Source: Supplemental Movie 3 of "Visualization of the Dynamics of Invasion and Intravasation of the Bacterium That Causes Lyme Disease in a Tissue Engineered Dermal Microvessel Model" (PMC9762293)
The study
The authors grow human dermal microvascular endothelial cells as a perfused tube, about 150 µm wide, in a type I collagen matrix. They inject Borrelia burgdorferi into the matrix to mimic a tick bite, and film how the bacteria move in the matrix and behave at the vessel wall.

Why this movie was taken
It is one of several live close-ups of individual bacteria at the endothelium. Bacteria (B31-A3 strain) express GFP (green); endothelial cells are labelled with CellTracker Deep Red (magenta). Single panel, confocal, focused on the equatorial plane of the vessel, so the endothelium is seen in section. The white arrow marks the bacterium being followed. Live imaging was done 24 or 48 h after inoculation (which one is not stated for this movie), at 1 s per frame; the printed clock runs from 00:00 to 00:25 (mm:ss). Scale bar 25 µm. The frames do not label which side is lumen and which is matrix.

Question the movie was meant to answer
How does a bacterium near the vessel wall behave over time, and where is it relative to the endothelial cells?

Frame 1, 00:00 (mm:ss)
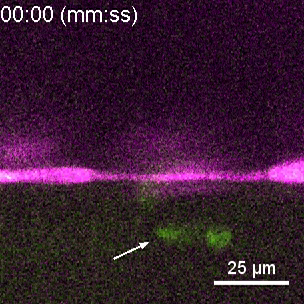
The system is a human dermal microvessel wall facing *Borrelia burgdorferi*, the spirochete that must cross this barrier to spread from skin into blood. CellTracker shows the endothelium in section as one continuous layer: the cells are thick in places, probably around their nuclei, and thin to a fine sheet between them, where neighbours would normally be joined by junctions. Borrelia swims by rotating flagella enclosed in its periplasm, which turn and bend the whole cell body. In collagen it typically alternates runs, reversals and pauses, and adhesins can tether it to matrix or endothelium. The movie asks whether a bacterium near the wall roams, attaches or crosses.

At the start, the followed bacterium is separate from the endothelium, roughly 20 µm away. Its GFP forms a blurred streak roughly parallel to the wall, with a second GFP-positive body beside it. Only about 5 µm of the streak is bright, fading out over about 12 µm, so part of the cell probably lies out of focus. A fainter GFP haze reaches from the wall about 9 µm toward the followed cell and laps slightly over the sheet; it could be another bacterium, mostly out of plane. The bacteria probably lie in matrix: their side carries a diffuse GFP background, as expected where many bacteria are out of focus, while the opposite side is nearly free of GFP and carries diffuse CellTracker haze, as expected from the curved wall around a lumen. One frame cannot show motility.

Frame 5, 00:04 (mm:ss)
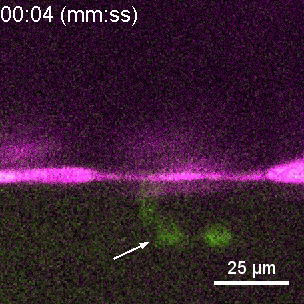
The followed *Borrelia* is working its body without travelling, as a spirochete does when its flagella keep turning but collagen or a bound patch holds it. Within 2 s its GFP swings from lying parallel to the wall to a slanted streak pointing at the endothelium, contracts to a rounder patch at 3 s, and leans toward the wall again at 4 s, while its far end stays about 20 µm away. Flagellar bending waves run at several cycles per second in other studies, so 1 s frames catch only scattered poses.

The haze at the wall is more likely a second, out-of-focus bacterium than this cell's other end. Its outer tip shifts between about 9 and 17 µm from the wall, so it is active too. At 2 and 4 s faint GFP nearly bridges it to the followed cell, but at 0 and 1 s a clear gap separates them. One long bent cell held at the wall is still possible. The bacterium on the other side stays put. The endothelium remains continuous and the followed cell's bright GFP does not reach it, so nothing here shows it attaching or crossing.

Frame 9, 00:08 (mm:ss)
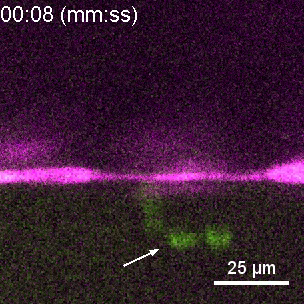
The followed *Borrelia* keeps flexing and drifts about 4 µm along the wall, toward the neighbouring bacterium, while staying roughly 20 µm from the endothelium. About 1 µm/s is slow beside the 4 µm/s reported for swimming in liquid (PMC2237901), so this looks more like the sweep of a restrained cell than a run. Collagen snagging and adhesin binding would look alike here.

The GFP at the wall behaves like a second bacterium sliding back and forth along its own length. At 5–6 s it reaches only about 8 µm from the wall and a faint haze strengthens on the far side of the thin sheet; by 8 s it stands nearly perpendicular to the wall, 13–17 µm long on the near side, and the far-side haze is gone. It is out of focus throughout, so it may pass over or under the wall in projection rather than through it. At 8 s its outer tip almost meets the followed cell in an L, which keeps one very long cell possible, though the combined span of more than 25 µm is large. The neighbour stays put and the endothelium shows no gap.

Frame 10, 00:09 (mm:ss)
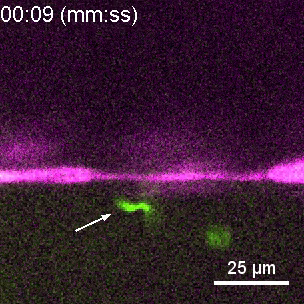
The followed *Borrelia* now appears much closer to the endothelium, so it is no longer just flexing in place. Within 1 s the far GFP patch disappears and a sharp, wavy body about 12 µm long lies parallel to the wall, roughly 10 µm from it. The bends fit a spirochete driven by periplasmic flagella, now largely in the focal plane.

If this is the same cell, as the arrow implies, its centre moved about 18 µm in 1 s. That is well above the 4 µm/s reported for *Borrelia* in liquid but within the roughly 30 µm/s reported in gel-like media, where it has something to push against (PMC2237901). Release of a strained body or a swing through the focal plane could add to the apparent step, and one frame pair cannot exclude that another bacterium came into focus.

The pale haze at the wall stays as bright as before although the patch has gone, and a faint stub of it shows past the new body. It therefore belongs to a separate bacterium rather than to a held end of the followed cell. The neighbour stays put, and no GFP appears beyond the endothelium.

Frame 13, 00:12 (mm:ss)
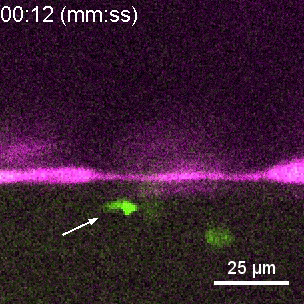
The followed *Borrelia* does not carry its fast advance on to the endothelium; it flexes almost in place for about 2 s, then shifts along the wall. At 10 s its wavy body has barely moved. By 11 s one end tilts up to within about 6 µm of the thin endothelial sheet, but at 12 s it has swung back, and the cell lies about 5 µm farther along, toward the thick endothelial cell body and still roughly 10 µm from the wall. Flagellar rotation is probably still bending the cell while collagen fibres hinder it, so thrust yields a short step rather than a run. The brief approach need not be probing of the endothelium.

Faint GFP stays where it was at 11 and 12 s, running from the haze at the wall to just past the followed body, and does not share its 5 µm step. This is the second, out-of-focus bacterium, still overlapping the edge of the endothelium, rather than a trailing end. The neighbour remains in place, and no in-focus GFP appears beyond the continuous endothelium.

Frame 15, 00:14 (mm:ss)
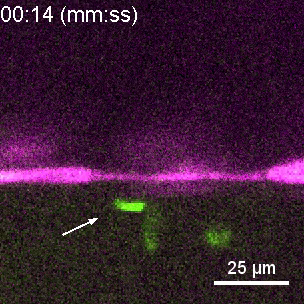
The second, fainter *Borrelia* withdraws from the endothelium into the matrix, while the followed one hardly travels. As the haze at the wall fades away over 2 s, the opposite tip of the same faint body advances to about 24 µm from the wall, at roughly 4–5 µm/s. Both ends move by a similar 9–10 µm and the visible length stays near 14 µm, as expected of a spirochete sliding along its own axis under flagellar thrust. A tilt through the focal plane may add to this, since its far tip also sharpens. Whatever contact or overlap it had with the wall was therefore transient.

The followed bacterium, still about 10 µm from the wall, backs off 2–3 µm from the thick endothelial cell body and changes from wavy to nearly straight. It probably keeps working its flagella against collagen without net progress. Its near end lies beside the sliding cell, which makes the two look joined, but it does not share the displacement. The neighbour stays put, and the endothelium remains uncrossed.

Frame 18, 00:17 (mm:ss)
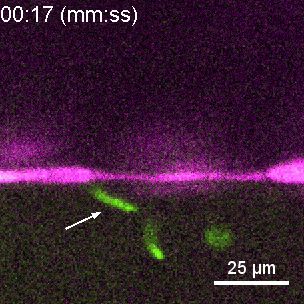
The followed *Borrelia* is reaching toward the endothelium. Its wall-side end extends about 5 µm by 15 s, pulls back slightly at 16 s, then advances again by 17 s to within 2–3 µm of the endothelium, where the thick cell body tapers into the thin sheet. The opposite end shifts only 2–3 µm, so most of this is probably a bent body straightening or tilting into focus, with a small net advance. Flagellar thrust against collagen would give such a stop-and-go approach.

The second bacterium goes the other way: it slows after its slide, creeps about 3 µm farther from the wall, and brightens at its far tip as that end comes into focus. A GFP-poor gap widens between the two cells, and together they span roughly 30 µm, long for one spirochete. No GFP overlaps or passes the endothelium, so this shows close approach by the followed cell, not demonstrated attachment or crossing.

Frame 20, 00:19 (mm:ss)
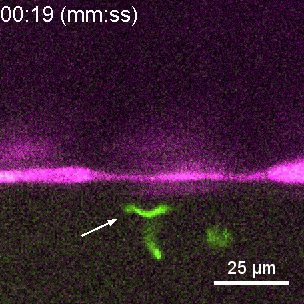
The followed *Borrelia* backs away from the endothelium and runs along it the opposite way, so its close approach did not become stable attachment. First the wall-side end withdraws 4–5 µm while the other end stays put and its GFP bunches up, suggesting the body folds or tilts through the focal plane. In the next second the whole cell moves about 8 µm along the wall, roughly 9 µm from it, with a wavy body. That is reversal in two steps, a pause with flexing and then a run. In other studies *Borrelia* flexes when the motors at its two ends work against each other and reverses when both switch; this probably happens here, though elastic recoil from collagen could help.

The bacterium moves past the near end of the faint segment, which keeps its place. This strengthens the two-cell reading, and the T-shape may be only a crossing in projection. The endothelium stays continuous and uncrossed.

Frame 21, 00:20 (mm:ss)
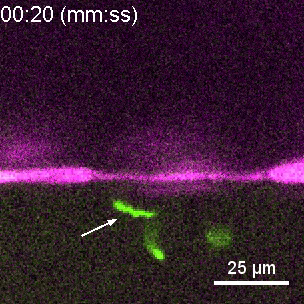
The followed *Borrelia* reverses again: after its run away from the thick endothelial cell body, it steps back toward it within a second. Both ends shift about 4–5 µm the same way, so the whole cell has moved, and its shallow V-shaped bend relaxes into a straighter, slightly kinked rod about 14 µm long. The end nearer that endothelial cell now leads and tilts toward the wall, but stays roughly 7 µm short of it. A motor switch at both ends could drive this, though one frame pair cannot separate swimming from the recoil of a bent body against collagen. Going back and forth over a few micrometres looks like a local search in a confining matrix, not adhesion.

The faint segment barely moves while this happens, its far tip shifting only about 1 µm, which again favours a second bacterium even though the two now meet in an L in projection. The neighbour stays put and out of focus, and no GFP reaches the endothelium.

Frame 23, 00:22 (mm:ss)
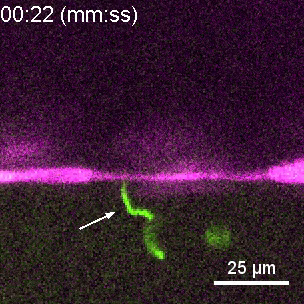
The followed *Borrelia* turns its leading end onto the endothelium, making its closest approach yet, by bending rather than running. It stays almost in place for 1 s while its wall-side end blurs and its rear end curls. Then the front half swings about 7 µm to stand nearly perpendicular to the wall, and its dimming tip reaches within about 1 µm of the thin endothelial sheet. The rear half hardly shifts. Flagellar bending probably levers the front around while collagen or drag restrains the rear. The visible body grows from about 14 to 17 µm, likely as an out-of-focus tip enters the plane.

The pose permits contact, but one frame cannot show adhesion, and the sheet stays continuous with no GFP beyond it. The tip now points at the thinnest stretch between two endothelial cell bodies, rather than at the cell-body edge it neared at 17 s. The rear end almost joins the second bacterium in an S, but that cell has moved independently since 13 s and keeps its place here, so the join is probably only a crossing in projection.

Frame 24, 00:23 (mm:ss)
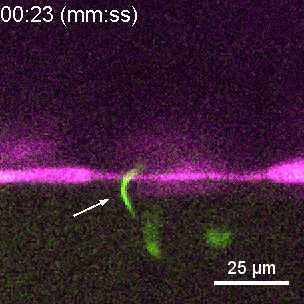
The followed *Borrelia* now appears to thread itself into or through the endothelium, the first frame to suggest that it crosses. Its leading end advances about 8 µm in 1 s and bends sharply at the thin sheet, with clear GFP about 4 µm deep, and fainter GFP somewhat deeper, on the far, probably lumenal, side. The rear end follows by about 6 µm toward the former elbow, so the body slides largely along its own path: thrust, probably flagellar, rather than the bending in place at 22 s.

Overlap in projection remains possible, but near the equator the wall stands almost upright, so a bacterium still outside would have to lie far out of focus to appear this deep. The tip could still be within or beneath a stretched cell. The crossing point lies in the thinnest, dimmest stretch of CellTracker between two cell bodies, where a junction is plausible, but no junction is marked, so the route, between or through cells, is unknown; the sheet shows no obvious gap.

The second bacterium stays behind, leaving a gap of about 5 µm.

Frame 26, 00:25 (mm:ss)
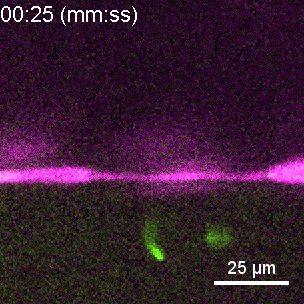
The followed *Borrelia* most likely completes its passage through the endothelium and enters the lumen, which would be intravasation. By 24 s its rear has advanced 6–7 µm toward the wall, with about 7 µm of body still outside, while dimmer GFP extends some 14 µm past the crossing point on the far side. There it bends over to lie nearly parallel to the wall, 5–6 µm inside it; swimming along the lumenal surface or drag from flow could do this. The body still passes through the same spot in the thin sheet, as expected if it threads a narrow opening at near-swimming speed, probably driven by its flagella.

By 25 s all its GFP has gone from both sides, about 3 s after the tip neared the sheet. It probably cleared the wall and left the focal plane by swimming or in luminal flow; its departure is not seen, so slipping out of focus on the matrix side cannot be excluded.

At the crossing point the CellTracker signal at 25 s is as strong as before, with no gap or retraction, so any opening was small or quickly closed; between or through cells remains unresolved. The second bacterium stays where it was, its far tip brightening again.

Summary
A perfused human endothelial tube forms the barrier that *Borrelia* must cross to get from collagen into the vessel. The followed bacterium probably drives itself with periplasmic flagella, but its progress is stop-and-go, as expected if collagen hinders it. From 0 to 8 s its GFP flexes and drifts about 20 µm from the endothelium. At 9 s a sharp, wavy body appears about 10 µm from the wall, an 18 µm step; this was either a fast run or a swing into focus, so identity across this step is not certain. From 10 to 20 s it flexes, steps along the wall, comes within 2–3 µm at 17 s, withdraws and reverses. At 22 s its front bends to the thin endothelial sheet, and at 23–24 s GFP extends across it, some 14 µm past the crossing point. By 25 s it is gone, and the endothelium stays continuous. A second, fainter bacterium overlaps the wall until about 13 s, slides 9–10 µm away into the matrix by 14 s, and barely moves from 17 s. A third GFP-positive body stays still throughout.

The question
The movie answers this partly: clearly for behaviour near the wall, less so for the outcome. The followed bacterium spends most of the movie on the probable matrix side, alternating flexing, short runs and reversals without lasting attachment (9–20 s). It then turns onto the thin sheet between thick endothelial cell bodies (22 s) and spans it (23–24 s), which most likely shows intravasation; the authors' caption calls it transmigration directly on contact with a cell–cell junction. The 25 s frame shows that it has left the plane, not where it went. Lumen is inferred from diffuse CellTracker haze and the near absence of the GFP background seen on the bacterial side, and a single plane cannot exclude overlap in projection or a position beneath a cell. No junction is marked, so these frames alone do not resolve a route between or through cells.

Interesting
1. The bacterium retreats after approaching the edge of a thick endothelial cell body (17 s) but seems to cross as soon as it meets the thinnest, dimmest stretch between cells (22–24 s). It may sample the wall until it meets a permissive site, perhaps a junction. Other work is divided: entry across the cell surface in cultured human endothelium (PMC11792520), both routes in lymphatics of mouse skin (PMC12546650). Confidence is low, from one event. Mapping many crossings against VE-cadherin would test this.

2. The apparent passage takes about 3 s and leaves no measurable loss of CellTracker at the site by 25 s. Endothelium may deform around a thin spirochete and reseal, or an opening may be too small to resolve. Confidence is moderate for the speed, low for resealing. Fast volumetric imaging with a membrane label and a dextran leak assay would test it; a motility mutant would test the need for flagella.

3. The second bacterium starts against the wall yet withdraws from it, while the followed one crosses nearby seconds later. It is motile, so a lack of thrust does not explain this; it may have overlapped the wall only in projection, or met it at a site that did not let it through. The withdrawal is clear, the cause a guess. In another movie of the study a bacterium also touches the endothelium repeatedly and fails to enter. Volumetric tracking of many contacts would separate failed entry from passing above or below the section.

